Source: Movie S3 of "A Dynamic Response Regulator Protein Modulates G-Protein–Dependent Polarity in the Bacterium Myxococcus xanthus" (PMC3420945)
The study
The authors work on the rod-shaped bacterium Myxococcus xanthus, which moves over surfaces and periodically reverses direction as its two cell poles exchange roles. They use deletion mutants, fluorescent fusions and motility assays to ask how three proteins relate to each other: MglA (a Ras-like G-protein), MglB (its GTPase-activating protein) and RomR (a response regulator).

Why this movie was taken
It belongs to a set filming single, isolated cells of different mutants on hard agar (1.5%), where one of the two motility systems (S-motility, driven by type IV pili) is inefficient, so mainly A-motility is tested. This one shows live cells lacking both romR and mglB. Single panel; cells are dark rods on a pale background, with no fluorescent marker (probably phase contrast; not stated for this movie). One frame every 30 s, for 20 min in total (40 frames). No scale bar or clock is visible in the frames supplied.

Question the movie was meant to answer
How, if at all, do individual cells lacking both RomR and MglB move on hard agar over 20 min?

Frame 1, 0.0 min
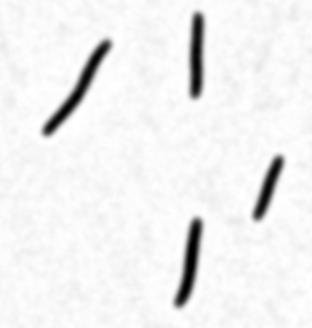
Four isolated *Myxococcus xanthus* cells lie on hard agar, each relying on whatever polarity system remains without RomR and MglB. In wild-type cells, other work shows that GTP-bound MglA gathers at the leading pole and switches on motility. MglB, its GTPase-activating protein, sits mainly at the lagging pole and keeps active MglA from building up there. RomR, concentrated at the lagging pole but present at both, helps place these proteins. When the Frz pathway signals, they swap poles and the cell reverses. A-motility uses Agl–Glt complexes that push against the surface along the cell body. It needs no neighbours, so separated cells on 1.5% agar test it well.

The double deletion asks whether MglA can still drive movement when its positioning factor and its brake are both missing. Losing MglB should leave more MglA in the GTP form, which might offset the loss of RomR, or leave both poles competing to lead.

The cells are intact, gently flexed rods that touch no neighbour, so group movement cannot carry them. Their lengths differ, with the shortest probably closer to its last division. Nothing in their outline marks a leading pole, and one frame cannot show whether they are moving.

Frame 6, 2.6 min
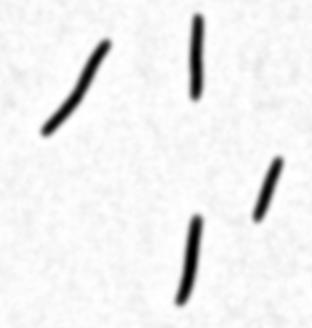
None of the four cells turns thrust into sustained progress in these 2.6 minutes, yet they are not inert. The longest cell slips toward its lower pole by about a third of a cell width in the first half-minute, regains nearly all of it in the next, and then moves little. The lowest cell creeps about a fifth of a width toward its upper pole. The uppermost moves about a quarter of a width toward its lower pole before giving part of it back, and the shortest slides slightly the same way. All of this is along the cells' own axes, with almost no sideways shift, which rules out stage drift. Half-minute shifts in a companion film of cells that also lack MglA stay below about 0.05 width, so these steps are real and may depend on MglA.

None of it is gliding. At the roughly 4 µm/min reported for *M. xanthus* (PMC4014417), a freely gliding cell would cover more than its own length in this time.

Without RomR and MglB, MglA may be failing to establish one leading pole, or Agl–Glt complexes may be working from both ends and cancelling out. Low MglA activity could weaken the thrust too. The remaining minutes should help separate a pause from a lasting defect.

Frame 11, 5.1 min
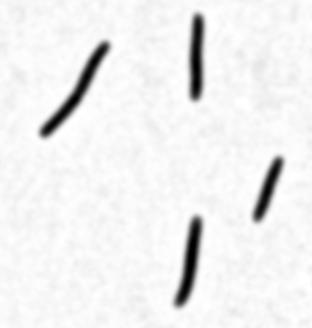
The longest cell makes its sharpest move so far and loses it as travel: after edging toward its upper pole by about a quarter of a cell width and holding there until 4.6 min, the whole rod slips nearly half a width toward its lower pole within the next half-minute. It ends about a fifth of a width below its 2.6 min position. Both its ends move together, so the rod slides and does not just flex. Its neighbours shift by less than a tenth of a width in that half-minute, so the slip belongs to this cell. Agl–Glt thrust whose direction is not held would do this, as expected if active MglA cannot keep one pole in the lead. Elastic recoil of a rod that had been pushed forward against the agar could look similar.

The lowest cell gives back more than half of its earlier creep toward its upper pole, and the uppermost rocks by about a tenth of a width. After five minutes all four cells still lie within about half a width of where they began, which makes a shared ordinary pause less likely, though not excluded. Without an MglA marker, competing poles cannot be told from too little active MglA.

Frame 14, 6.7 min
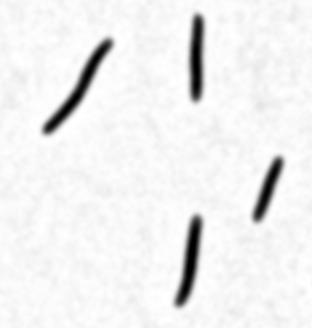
The longest cell is pushed toward its upper pole again, reversing the backward slip that ended at 5.1 min. Both its ends advance together by a little under half a cell width, mostly in the first minute, then the advance slows. The whole rod is therefore being displaced along its axis, not just flexing or growing. Taking a typical *M. xanthus* width of about 0.5 µm, that is roughly 0.2 µm in 1.6 min, far below the few micrometres per minute often reported for wild-type A-motility.

The other three cells shift by only about a tenth of a width, and not together. Repeated changes of direction fit simple elastic recoil less well, though stick-slip on the agar remains possible. Probably some Agl–Glt thrust survives in this cell, but without RomR and MglB neither pole keeps the lead for long. Whether Frz signalling contributes to these switches cannot be judged here.

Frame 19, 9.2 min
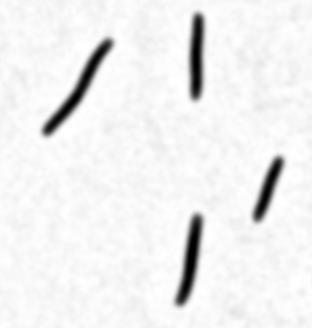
The longest cell now rocks in place instead of building on its last advance. Its two ends slip together toward the lower pole by about a quarter of a cell width by 7.2 min, return by about a third by 7.7, slip again by a third at 8.2 and largely recover by 9.2 min, leaving almost no net displacement.

The uppermost cell makes its own excursion: it moves about a third of a width toward its upper pole between 6.7 and 7.7 min, then loses over half of that in the next half-minute. The lowest steps slightly toward its upper pole at 8.7 min, and the shortest hardly moves. The cells do not keep time with one another, so the rocking arises in each cell or its contact with the agar.

Cells lacking MglB reverse unusually often, and so do cells lacking both RomR and MglB in another study (PMC3441718), so rapidly alternating thrust could produce this. A tethered rod straining against an adhesion would fit too, and swings this fast are barely resolved at 30 s intervals. Either way, neither cell makes useful progress.

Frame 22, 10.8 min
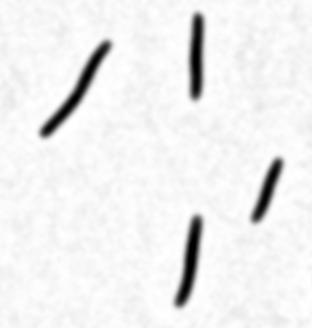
The longest cell keeps rocking along its axis without holding a direction. Both its ends slip together toward the lower pole by about 0.3 cell width by 9.7 min, recover about half by 10.3 and slip again by 10.8. This repeats the swings seen since about 7 min in size and timing, so any thrust is not being rectified into travel. The repetition fits thrust that alternates rapidly without the MglB brake, but it also fits a tethered rod tugged by weak Agl–Glt activity.

The shortest cell joins in faintly: between 10.3 and 10.8 min the whole rod slides about a tenth of a width toward its lower pole, and its lower end curves a little more as it does so. The lowest cell slides about 0.15 width toward its lower pole over the interval, and the uppermost rocks by less than a tenth. Halfway through, no cell has glided, making a lasting defect more likely than a pause.

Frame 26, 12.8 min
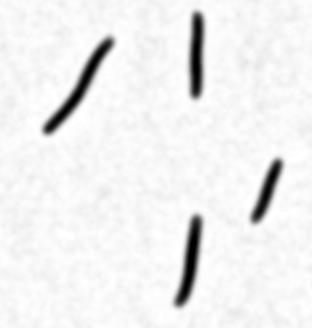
The longest cell pauses its rocking and moves one way for two minutes. Both its ends creep together toward the upper pole, with a near-stall between 11.8 and 12.3 min and no clear slip back, for a total of about 0.4 cell width. About two thirds of that only regains what it lost by 10.8 min, so the net gain is tiny. At an assumed 0.5 µm width this is about 0.1 µm per minute, similar to the creep ending at 6.7 min and far below gliding.

A run of same-direction steps fits random jostling about a fixed point less well than the earlier swings did. Weak Agl–Glt thrust that briefly favours one direction could produce it, but so could slow relaxation of a strained adhesion.

The uppermost cell runs the same way for part of this time, gaining about a fifth of a width toward its upper pole by 12.3 min before giving back almost half. The lowest ends where it began. The shortest keeps its slight bend and slips a little further toward its lower pole in the last minute, so its earlier change was not lost. Across the four cells, the A-motility defect persists.

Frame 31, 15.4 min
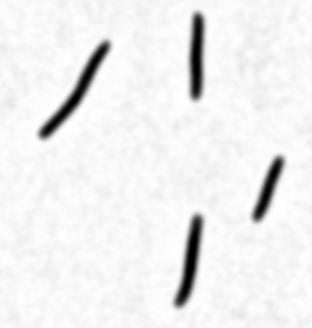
The longest cell gives up its creep toward the upper pole and slips back, so whatever moves it still does not hold one direction. Both its ends shift together toward the lower pole until 13.8 min, partly recover by 14.4, nearly stall, then slip again by 15.4. The total is about half a cell width, erasing the gain made by 12.8 min. The run I saw then was therefore one phase of a larger back-and-forth, not lasting dominance of one pole.

The shortest cell, which rocks by about a tenth of a width until 14.9 min, shifts as a whole toward its upper pole by about a quarter of a width by 15.4, and its lower end straightens as it goes. The longest cell slips the opposite way in the same half-minute and the other two barely move, so drift is excluded. The lowest cell makes a similar but smaller excursion earlier, toward its upper pole at 14.4 min and most of the way back.

A brief burst of Agl–Glt thrust, or release of a strained adhesion, could cause such steps; later frames must show whether the shortest cell's persists. Weak, unrectified thrust remains plausible, but no cell glides.

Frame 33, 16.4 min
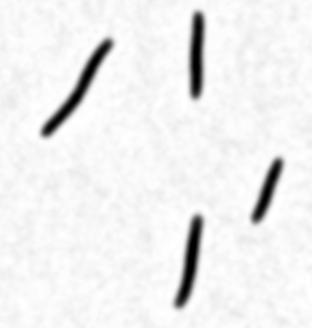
The longest cell reverses again: the slip toward its lower pole that ended at 15.4 min gives way to a step toward its upper pole. Both its ends shift together by about 0.3 cell width by 15.9 min, then stay put until 16.4. The whole rod is displaced and then stalls, regaining somewhat over half of what it last lost.

The uppermost cell, so far quieter, now moves as strongly. It slips about 0.2 width toward its lower pole by 15.9 min and then jumps about 0.3 width toward its upper pole in the next half-minute, opposite in phase to the longest cell at first. Both its ends move together, so this too is displacement of the rod along its axis.

The shortest cell does not build on its earlier step. It slips back toward its lower pole by a fifth of a width or less, so that step now looks like a brief excursion rather than the onset of gliding. The lowest rocks by about a tenth.

A jump followed by a stall suits a short Agl–Glt push that soon fails or is countered, or stick-slip release of an adhesion. No cell turns movement into travel, so the A-motility defect persists.

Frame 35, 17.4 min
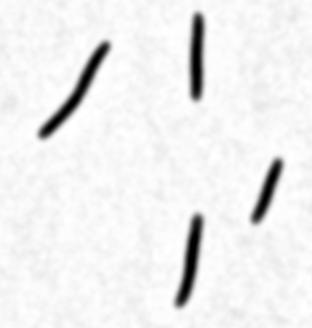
The longest cell again fails to hold a direction. The stall that followed its last step gives way to a slip toward its lower pole, slight in the first half-minute and mostly in the second. Both its ends move together by about a third of a cell width and its bend is kept, so the whole rod is displaced. The slip at least cancels the gain made by 15.9 min, returning the cell close to where it lay at 15.4.

The uppermost cell also loses ground, sliding about a sixth of a width toward its lower pole and so undoing half of its last jump. The shortest rocks by about a tenth and ends where it began, while the lowest edges slightly the other way, so stage drift cannot account for the slips.

After more than 17 min, the longest cell still shuttles over less than a width, with irregular stalls and runs. That suits weak Agl–Glt thrust whose direction keeps switching without MglB and RomR, but a tether or strained adhesion that limits its range could explain the repeated returns. No cell glides.

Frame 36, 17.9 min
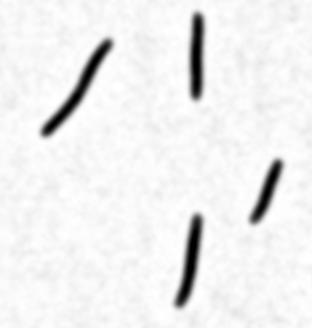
The longest cell reverses its slip within a single half-minute and jumps back toward its upper pole. Both its ends advance together by about a third of a cell width with the bend kept, so the whole rod is displaced and nearly cancels the loss of the previous minute. The uppermost and lowest cells stay almost put. The shortest slides less than a tenth of a width toward its lower pole, and its lower end curves further as it does so, so it is not travelling.

The return is about as fast as the slip, most of which also fell within one half-minute. Equal speeds in both directions give no sign of a slow push followed by a quick elastic snap-back; short Agl–Glt pushes of similar strength in opposite directions would look like this. At one frame every 30 s a faster recoil could still be hidden, and without an MglA marker one cycle cannot decide. In either case, displacement remains confined to less than a cell width, and no cell glides.

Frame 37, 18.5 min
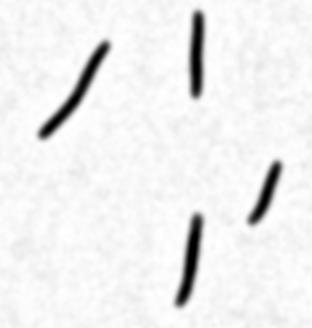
The longest cell loses its last advance within a half-minute and slips back toward its lower pole, so thrust, if present, still has no lasting direction. Both its ends shift together by about a third of a cell width and its bend is largely kept, so the rod moves as a whole and returns close to where it lay at 17.4 min. The slip matches the preceding jump in size and speed.

Quick switches of similar size fit weak Agl–Glt thrust that changes direction without the MglB brake, though a tether that limits how far the rod can go remains possible.

The shortest cell shifts the same way by about a fifth of a width, the furthest toward its lower pole it has been, and its lower end bends most there. The uppermost moves almost as far in the opposite sense, toward its upper pole, while the lowest hardly shifts. Cells moving in opposite senses in the same half-minute rule out stage drift. No cell glides.

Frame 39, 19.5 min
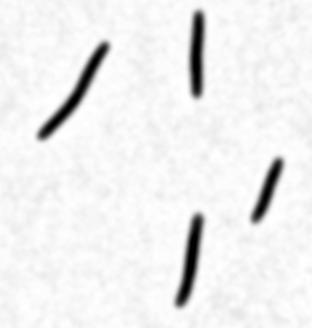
The shortest cell now moves while the longest mostly rests, so the small displacements are not peculiar to one cell. It slides toward its upper pole by about a third of a width, in two similar half-minute steps, and its lower end straightens as it goes. That could be a short Agl–Glt push, or a bent rod relaxing as an adhesion lets go. This more than recovers its last slip but resembles its brief excursion at 15.4 min, and too little time remains to show whether it would last.

The longest cell edges up slightly by 19.0 min, then slips about 0.15 width toward its lower pole. The uppermost and lowest stay nearly put.

Over nearly 20 min, no cell here glides. Without both RomR and MglB, A-motility gives no sustained travel in these four cells. In companion films, a cell lacking only MglB glides about its own length before reversing, cells lacking only RomR at most shuttle by about a width, and cells lacking MglA as well hold still. Loss of RomR therefore probably costs these cells directional travel, while MglA still allows some movement. One field per strain is thin evidence, and MglA localization would be needed to say how.

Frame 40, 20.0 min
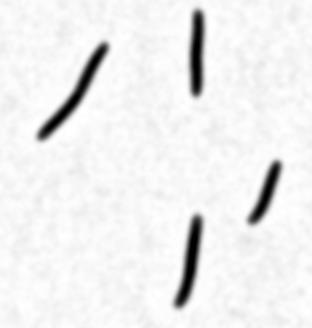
The shortest cell undoes its last step within the final half-minute, so that advance was not the start of gliding. The whole rod slides back toward its lower pole by a little under a third of a width, its lower end swings sideways at the same time, and it regains the bend it had lost. It returns to nearly the position and shape it had at 18.5 min, and the bend has deepened each time it moved this way. That suits a rod sliding to and fro along the same curved path better than one pinned at mid-body, because its middle moves along with its ends. The longest and lowest cells slip by about a tenth of a width or less, and the uppermost edges about as far toward its upper pole.

The movie ends with all four cells within about half a width of where they began. The lowest and longest have grown 3–4% longer, so these cells are alive while failing to travel. Losing MglB therefore does not give them effective A-motility when RomR is also absent. Another study found this double mutant motile and hyper-reversing, with MglA mostly diffuse or in non-polar clusters (PMC3441718). Rapid reversal of thrust with too little run between switches would fit both results, but where MglA acts in these cells remains open.

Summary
In wild-type *M. xanthus*, other work shows that MglA-GTP at the leading pole directs the Agl–Glt complexes that drive A-motility. MglB keeps active MglA from the lagging pole, and RomR helps position both proteins. The four isolated cells here lack RomR and MglB, and none converts its remaining thrust into travel over 20 min.

All four nevertheless shift to and fro along their own axes. The longest cell shuttles most, by up to nearly half a cell width per half-minute (4.6–5.1 min). It rocks until 10.8 min, creeps toward its upper pole until 12.8, slips back by 15.4, jumps forward again at 17.9 and ends about half a width below its start. The uppermost cell makes excursions of about a third of a width (6.7–7.7 and 15.9–16.4 min). The shortest drifts back and forth toward its lower pole, ending half a width from its start and more bent. The lowest moves least. The lowest and longest grow 3–4% longer, so the cells are alive.

Half-minute steps are several times larger than those in a companion film of cells that also lack MglA, and almost purely axial. They are therefore probably MglA-dependent thrust that is not held in one direction, although a tether could limit its range. No marker reports where MglA is.

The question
The movie answers the descriptive question clearly for these four cells: without RomR and MglB they show no sustained A-motility on hard agar, only axial shuttling within less than a cell width. Comparing 0.0 and 20.0 min shows each cell near its starting place. The frames at 5.1, 6.7, 15.4, 17.9 and 20.0 min show the longest cell going back and forth rather than gliding.

The companion films help place this. A cell lacking only MglB glides about its own length before reversing. Among three cells lacking only RomR, one shuttles over about a width, one rocks and one holds still. Cells lacking MglA too hold still. The double mutant here looks more like the *romR* mutant. Another study reports the double mutant as motile and hyper-reversing (PMC3441718), so how far such cells travel may depend on conditions or sampling. With one field per strain, 30 s sampling and no wild type, the movie cannot establish why travel fails.

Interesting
1. The longest cell shuttles as a whole, turning round after most half-minute steps (5.1, 6.7, 15.4, 17.9 min). Thrust might alternate too quickly for net travel, or an adhesion might pull an actively pushed rod back. I am sure of the motion and moderately sure that it is active, because cells lacking MglA do not show it. Imaging every 1–2 s, adding an *aglQ* deletion to remove the A-motility motor, and tracking MglA and AglZ would test this.

2. The shortest cell bends more each time it slides toward its lower pole and straightens when it returns (15.4, 18.5, 19.5 and 20.0 min). It may follow the same curved path, perhaps its own slime trail, or local thrust could bend the rod. My confidence in the coupling is high, in its cause low. Imaging slime and adhesions by interference reflection, with Glt complexes labelled, would test this.

3. Cells on the same agar differ: the longest shuttles about two to three times as far per step as the others. Length, cell-cycle stage, MglA level or local adhesion could set this. Confidence is low with four cells. Tracking hundreds of cells, with *mglA* mutants as the still baseline, and relating displacement to length and MglA signal, would test it.

